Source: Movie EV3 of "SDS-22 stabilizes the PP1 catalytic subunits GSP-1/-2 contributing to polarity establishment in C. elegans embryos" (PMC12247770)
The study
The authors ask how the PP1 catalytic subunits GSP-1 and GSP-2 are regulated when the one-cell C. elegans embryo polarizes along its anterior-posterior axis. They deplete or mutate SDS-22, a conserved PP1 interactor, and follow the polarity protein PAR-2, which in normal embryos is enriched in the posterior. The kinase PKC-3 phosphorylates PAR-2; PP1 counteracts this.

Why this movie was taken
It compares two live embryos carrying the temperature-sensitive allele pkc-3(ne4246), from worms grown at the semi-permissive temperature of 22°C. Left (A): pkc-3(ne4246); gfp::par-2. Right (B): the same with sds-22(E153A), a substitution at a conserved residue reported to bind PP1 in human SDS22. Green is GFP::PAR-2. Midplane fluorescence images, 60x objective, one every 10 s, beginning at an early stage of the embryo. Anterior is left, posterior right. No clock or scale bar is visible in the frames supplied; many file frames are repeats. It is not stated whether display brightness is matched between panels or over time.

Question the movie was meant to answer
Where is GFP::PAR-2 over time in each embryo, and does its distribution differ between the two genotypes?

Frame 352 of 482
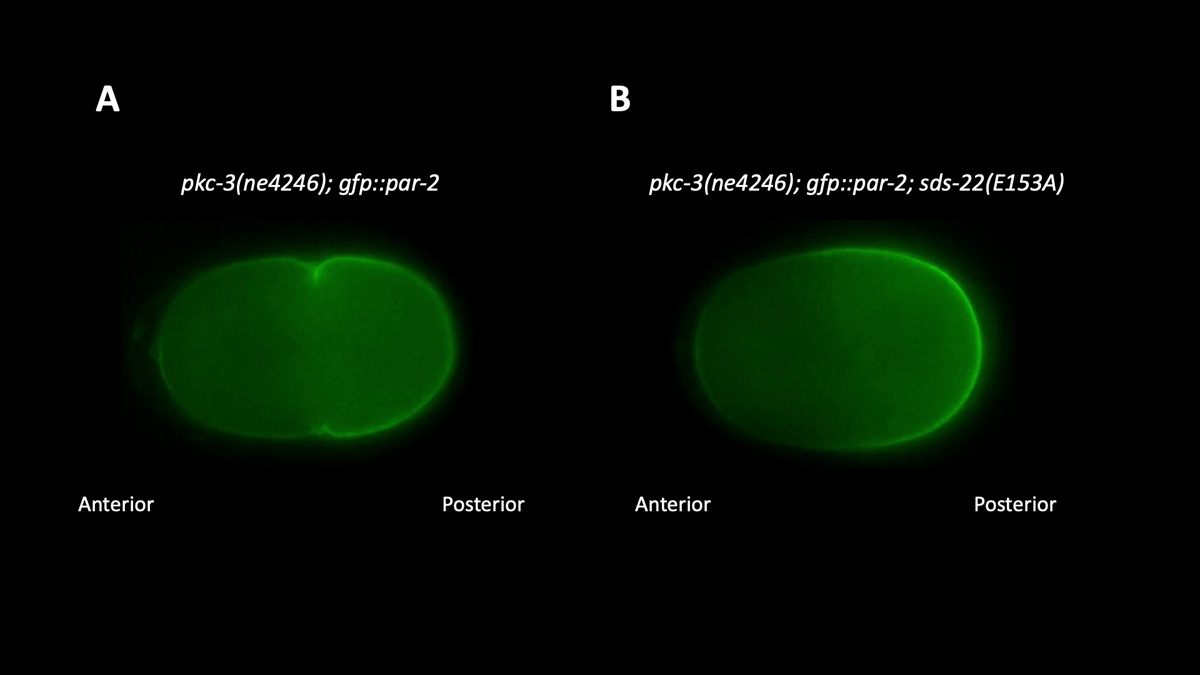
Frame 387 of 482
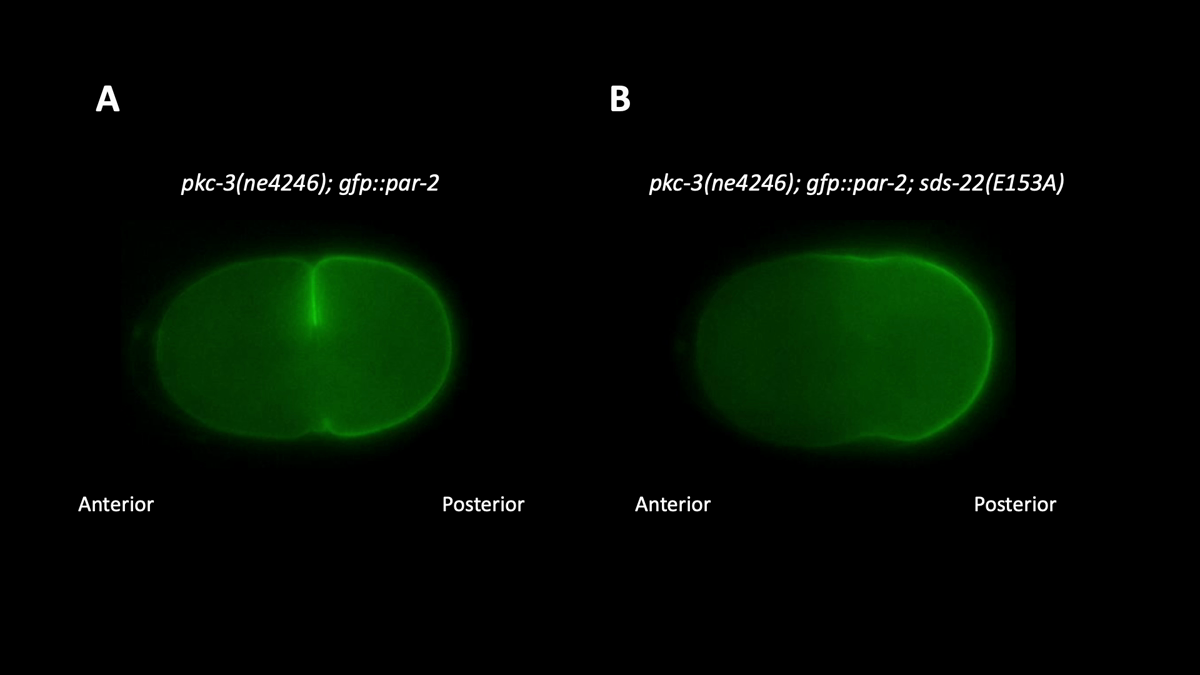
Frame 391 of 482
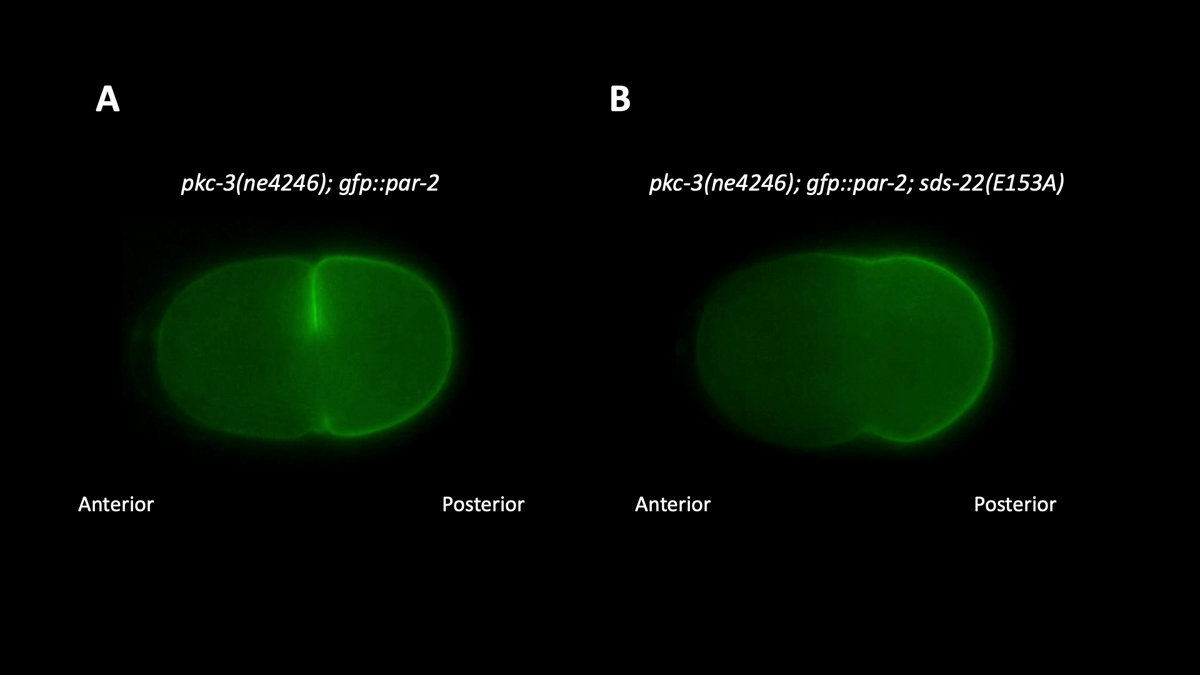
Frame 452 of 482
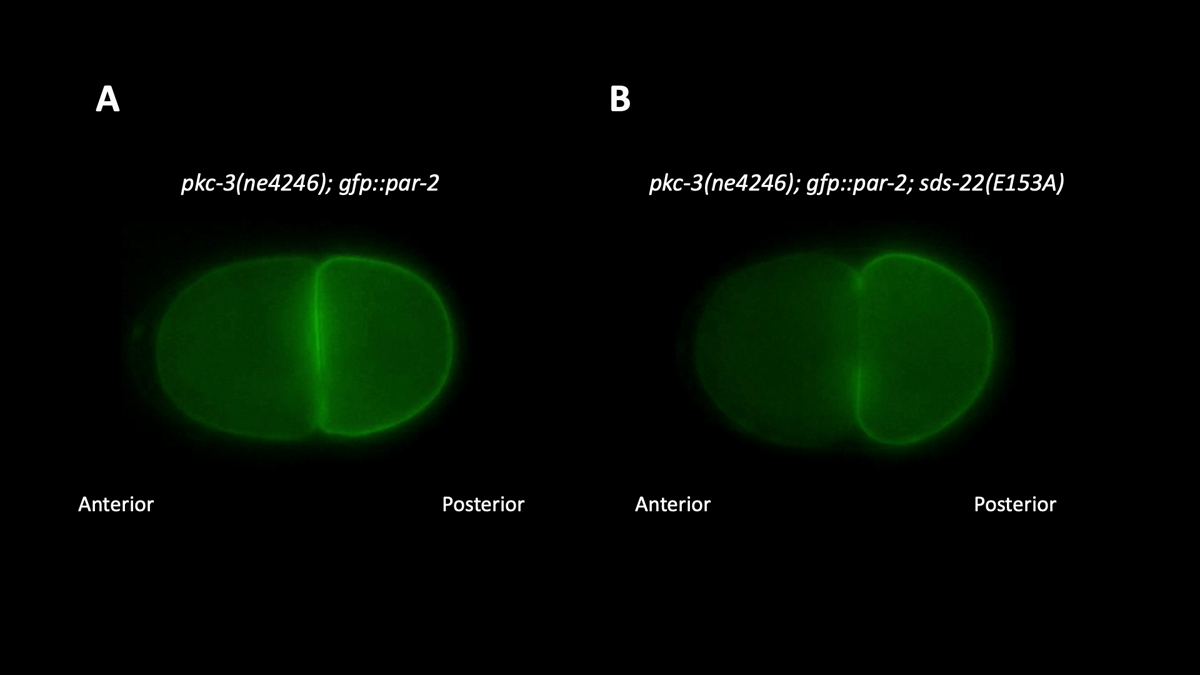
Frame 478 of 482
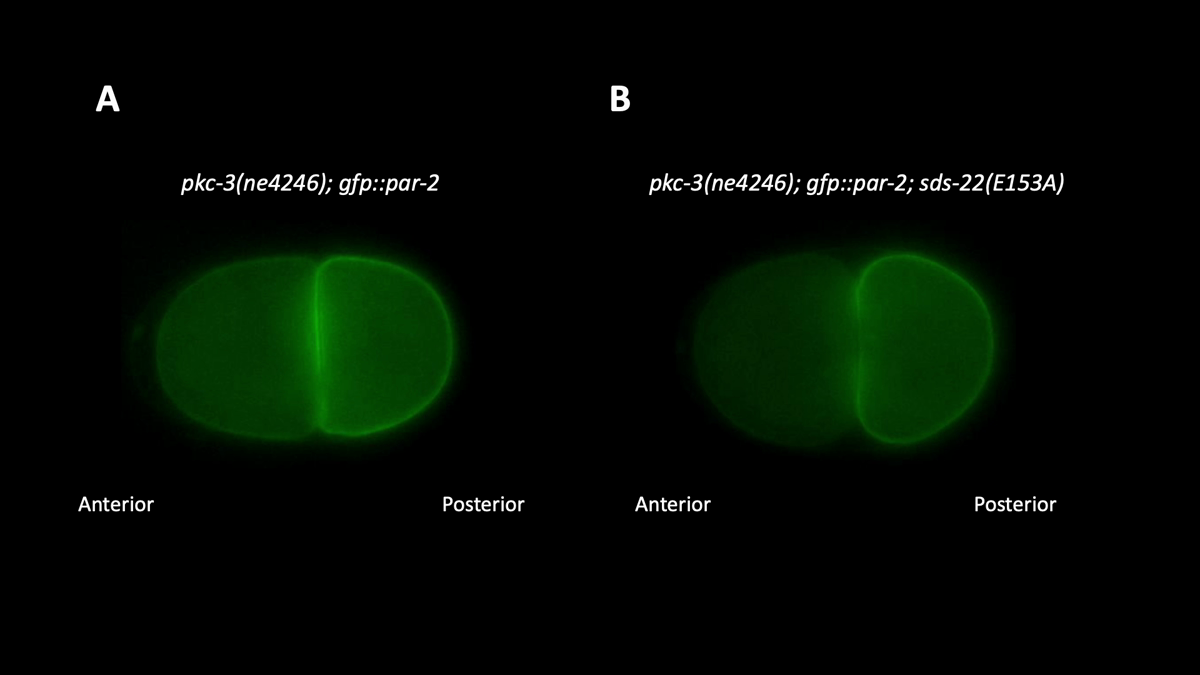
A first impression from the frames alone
PAR-2 patch ahead of the furrow is lost during cytokinesis, so boundary and division plane end up matched. Seen: around 368-409 the cap extends clearly anterior to the shallow notch on one flank. By 437-478 the AB cortex there is nearly dark, the notch is bright and PAR-2 follows P1's outline. The furrow also shifts slightly anteriorly, toward the cap edge. The earlier note expected AB to inherit this patch, but little remains. Established: wild-type zygotes can correct a mismatch between PAR boundary and furrow during cytokinesis. Inference: this correction still works with weak PKC-3 and altered SDS-22, either by PKC-3 clearing PAR-2 or by flow carrying it into the furrow. The single mutant keeps PAR-2 on both sides of its furrow, so it would be a non-correcting counterpart.

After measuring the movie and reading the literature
Polarity cap edge retreats to the division plane
In one double-mutant worm embryo, a strip of polarity protein lying ahead of the division furrow is lost as the cell divides, so the cap ends at the new cell boundary, as already known for normal embryos.

What cannot be settled comes first. No flow marker, late PKC-3 inhibition, furrow block or z-stack exists here, so cause is untested, and the reported patch is one flank of one embryo.

As this zygote with weak PKC-3 and altered SDS-22 divides, PAR-2 on its upper flank reaches well ahead of the future division plane. Cortical excess over adjacent cytoplasm there is 0.35 at frames 343-352, 0.19 at 382-387, 0.02 at 413 and below zero from 421, the level of bare cortex. PAR-2 behind the plane persists. The cap edge moves from 0.32 to 0.55 of embryo length beside a plane at 0.51, and is seen sliding into the notch; the notch moves only 0.03-0.04. The observation stands.

Some measurements weaken it. Panel B jumps between 387 and 391, dimming 14%, and half the integrated signal goes across 387-395. Loss occurs on both sides of the jump, so I keep the direction and not the rate. An earlier dip at 352-356 also affects the posterior.

In the controls, 9 of 16 flanks in 8 embryos carry a patch before division. Five end at background: this one, both flanks of pkc-3; sds-22(RNAi), one of gfp::par-2 and one of sds-22(E153A). So retreat is not special to the double mutant. However, in gfp::par-2 and sds-22(E153A) it is finished before a notch is detected, so it may be mitotic loss that precedes the furrow.

The first reader called the single mutant non-correcting. That is partly right: 0 of 4 pkc-3 flanks reach background, and the EV1 control ends nearly equal on both sides of its furrow on the lower flank. But the partner embryo in this movie falls from 0.33 to 0.05 on its upper flank while P1 stays bright: incomplete rather than absent. That panel is frozen from about frame 434.

Whether PAR-2 is carried into the furrow or released in place stays open; the profile both drops and shifts.

The source paper reports that PAR-2 ends in P1 and analyses pronuclear meeting; the passages, Figs 1 and 3 and the appendix text do not describe the retreat. The process is named in the title of Schenk et al. 2010, known to me only by citation (not openable). The nearest paper I opened, PMC9799973, concerns anaphase ECT-2 and flows. What is left as possibly new is the genotype contrast, 3 of 3 flanks against 0 of 4, in two embryos each: a hint for a kymograph series.

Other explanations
(a) Bleaching: insufficient, ratio measure; 3%. (b) Focus change or rotation at 387-391: real discontinuity; trend precedes and follows it; about 10% that it accounts for most of the loss. (c) Furrow moves to the cap: notch moves 0.03-0.04 against about 0.2 for the edge; minor. (d) Mitotic loss of weak cortical PAR-2 not caused by the furrow: favoured by the early timing in EV2 A and B and by the fall on both sides in EV1 pkc-3 ctrl (upper ahead 0.29 to 0.12, behind 0.36 to 0.20); about 17%, not excluded. (e) Single mutant as non-correcting counterpart: mixed. For it: 0 of 4 flanks reach background, and EV1 ctrl ends nearly equal on both sides (lower 0.12 ahead, 0.10 behind). Against it: main A, the partner in this movie, falls 0.33 to 0.05 on the upper flank and 0.14 to 0.07 on the lower while behind stays 0.35-0.37, i.e. largely but not fully cleared. The abrupt half-maximum jump in A to 0.57 is partly a dip at the furrow fold and is not used as evidence.

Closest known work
Nearest by subject: PMC3188577, Schenk, Bringmann, Hyman and Cowan 2010, 'Cortical domain correction repositions the polarity boundary to match the cytokinesis furrow in C. elegans embryos'. NOT opened (tool says not in the open collection); title seen in the references of PMC11627365. Same by title; genotypes and mechanism could not be checked. Nearest OPENED: PMC9799973, ECT-2 asymmetry and cortical flows at anaphase, reduced by par-2(RNAi); no PAR-2 boundary matching in passages read. Also opened: PMC7972452, equalized divisions keep normal PAR-2 distribution; PMC11627365, PAR dosage robustness; PMC6803361, longitudinal flow in cytokinesis needs par-2. Left as possibly new: only the genotype, pkc-3(ne4246) with reduced SDS-22 function.

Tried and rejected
Profile-shape test of flow versus local loss: ambiguous. First outline tracing left gaps in two embryos; redone. Integrated patch signal not used for rate because of the 387-395 jump. Notch tracking before about 404 noisy. My earlier statement that the single mutant contradicts the reader's contrast was too strong and is withdrawn: 0 of 4 flanks reach background. Ten searches did not return Schenk 2010.

